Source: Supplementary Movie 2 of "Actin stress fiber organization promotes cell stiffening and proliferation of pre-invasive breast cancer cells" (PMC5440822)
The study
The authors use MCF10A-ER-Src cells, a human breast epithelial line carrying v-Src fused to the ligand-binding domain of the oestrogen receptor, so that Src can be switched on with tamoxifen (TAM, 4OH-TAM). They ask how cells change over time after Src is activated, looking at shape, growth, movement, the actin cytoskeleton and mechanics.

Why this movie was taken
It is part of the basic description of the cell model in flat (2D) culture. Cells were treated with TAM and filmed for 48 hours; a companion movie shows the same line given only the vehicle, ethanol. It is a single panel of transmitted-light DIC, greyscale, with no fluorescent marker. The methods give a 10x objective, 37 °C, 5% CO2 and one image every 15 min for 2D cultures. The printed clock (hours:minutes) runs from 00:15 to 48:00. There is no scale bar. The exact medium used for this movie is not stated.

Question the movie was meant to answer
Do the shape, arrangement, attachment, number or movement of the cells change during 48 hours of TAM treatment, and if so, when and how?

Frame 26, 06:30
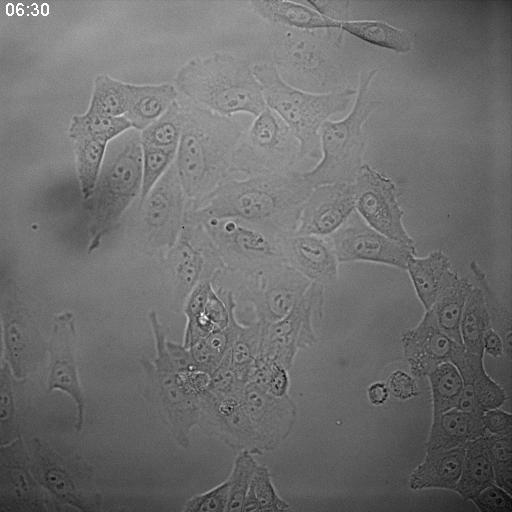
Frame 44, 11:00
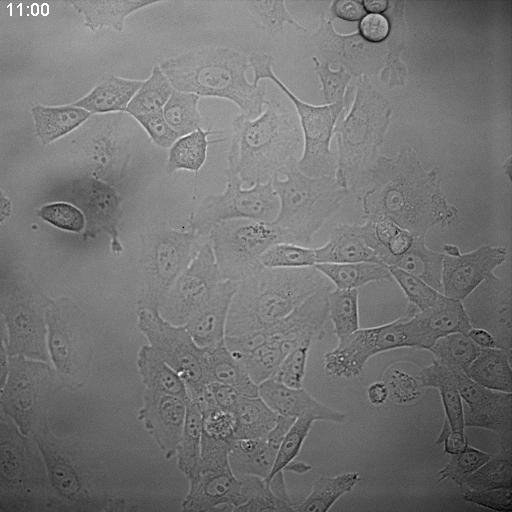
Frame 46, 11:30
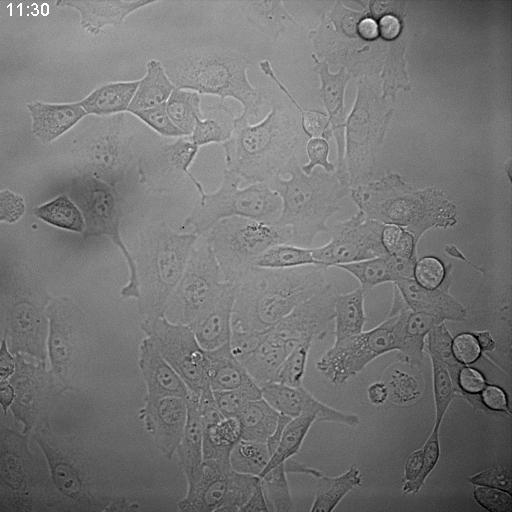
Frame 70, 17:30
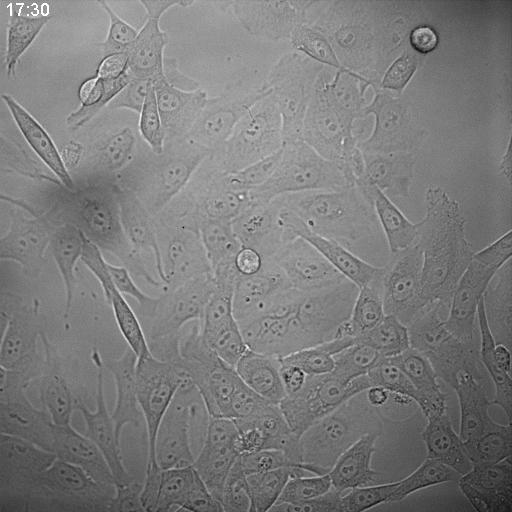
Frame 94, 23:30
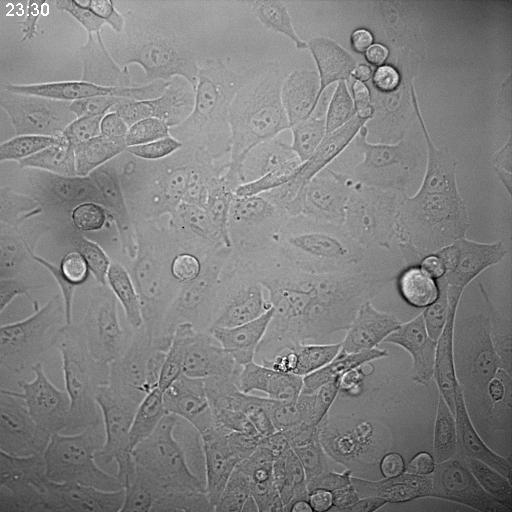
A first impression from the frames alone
A thick/thin split is visible from about 4-6 h, and the later raised cluster may descend from the early thick group. Seen: from 04:15-11:00 the upper-left cells are compact and high-contrast with sharp shared borders, while cells one row to the right are so thin that little but nuclei and nucleoli shows. The same area holds the chain at 11:30, spindles at 15:15-19:15, the compact tapered group at 20:30-24:45, spheres and spindles at 34:15-41:00 and the ball at 45:15. The flat neighbours stay flat. Established: epithelial lines can hold heritable differences in adhesion or contractility, and transgene level varies between cells. Inference: the eventual layer may be set by a state that predates the first long rounding (about 16:00) and passes to daughters. TAM would then reveal or amplify an existing difference rather than split a uniform population. Continuity of individual cells is not proven at contact-sheet spacing.

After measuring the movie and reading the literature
Most dividing cells kept their parent's thickness
In one film of breast cells with the Src oncogene switched on, five compact cells gave ten compact daughters and nine flat cells gave no daughter that I saw turn compact, but a few undivided cells changed type and the ball seen at the end gathered cells from several places, so whether early shape predicts final fate remains untested.

What could not be tested comes first. The claim needs raised and flat cells at 48 h traced back to the start. I could not do that: identities are lost in overlaps at about 30-35 h, and no cell of the final ball was traced unbroken. Nor was likeness between sisters compared statistically with likeness between neighbours. The film starts after TAM, so a difference older than TAM cannot be shown.

What is seen is narrower. The upper-left cells differ from flat neighbours in DIC texture at 6.5 and 10.75 h (p=0.015 and 0.008) but not at 0.75 or 18 h (p=0.28 and 0.19). The points were hand-picked, and field contrast rises over the first hours. The group's few founders are already present at 00:15, at least one of them compact, so 4-6 h is not a true starting point.

Across divisions, five compact mothers gave ten of ten compact daughters, the last four followed only briefly. Nine flat mothers gave about 14 of 18 daughters seen to re-flatten, four unclear, none seen compact. One flat daughter overlapped by compact cells for about seven hours was flat when they left. Both daughters of another flat cell stayed spherical for 5-6.5 h after dividing at 27.5 h, then flattened.

Several results go against a fixed state. One compact spindle became broad and flat, and two intermediate cells seemed to become compact (tracking unreliable). One compact cell's texture fell from 9.2 to about 7, and one thin cell's rose from 5.2 to 7.5. The ball gathers a pair from the left edge, a spindle from the top and a chain of four; only part of that chain leads toward the early compact group. Few founders and unblinded scoring mean the counts are not independent evidence of heritability. Local tension remains a serious rival.

In ethanol, compact and flat cells also occur early but no balls form. Src dose as the cause is untested.

The passages read in the paper report progressive detachment, and in review a discarded pool. I could not see Figure 1c or any other figure. Nearest in print, MCF10A-derived clones with two states form spheroids from 2D, and inherited cell state is known. What is left as new is a small set of mother-daughter counts. A nuclear marker with tagged ER-Src, filmed from before TAM, would decide it.

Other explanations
1. Local setting (about 33%): tension and contact at a free edge make cells look thick, and sisters look alike because they stay together. For: looks change with contacts and texture drifts. Against: one flat cell within the group, and flat cells at the same edge, stayed flat. Not separated from inheritance by any statistic here.
2. Cell cycle or recent plating (about 8%). For: spreading and divisions in f1-20. Against: one cell compact f26-56, 7.5 h.
3. Optics as the whole cause (about 5%): contrast drift and dust. Against: both looks lie side by side in one frame.
4. Random late splitting under TAM (about 4%). For: no balls form in ethanol, and no ball cell was traced to the start. Against: the two looks exist by 6.5 h.

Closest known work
Nearest opened: PMC13484392 (preprint; passages read). MCF10A-derived clones hold coexisting, reversible epithelial and mesenchymal states and self-organise from 2D into spheroids. Same: two looks in this cell background, clusters rising from 2D. Differs: stress-evolved clones, no Src switch. Left as new: only the mother-to-daughter counts in one Src-on film.
PMC5356442 (passages read): clones keep their epithelial-to-mesenchymal ratio, heritability 0.89. Differs: cancer cells, weeks, barcodes and markers.
PMC5989152 (passages read): MCF10A Src-ER cells show heterogeneous morphologies after 4-OHT. Same cell model; bulk proteomics, no lineages in the passages read.
PMC6224566 (passages read): vSrc cells round and extrude at mitotic entry in zebrafish. Differs: mosaic expression, in vivo.
PMC10850087 (not opened; abstract): sister cells used to find primed drug-resistant states.

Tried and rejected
Template tracking through fast changes and overlaps (correlations down to about 0.3). Complete backward lineages from 48:00 (spheres overlap). Absolute texture comparison between TAM and ethanol (different contrast from the start). Zoomed views in checks were not displayed and are not evidence. Long rounding as a mark of the raised fate: contradicted in 1 of 1 pair followed.

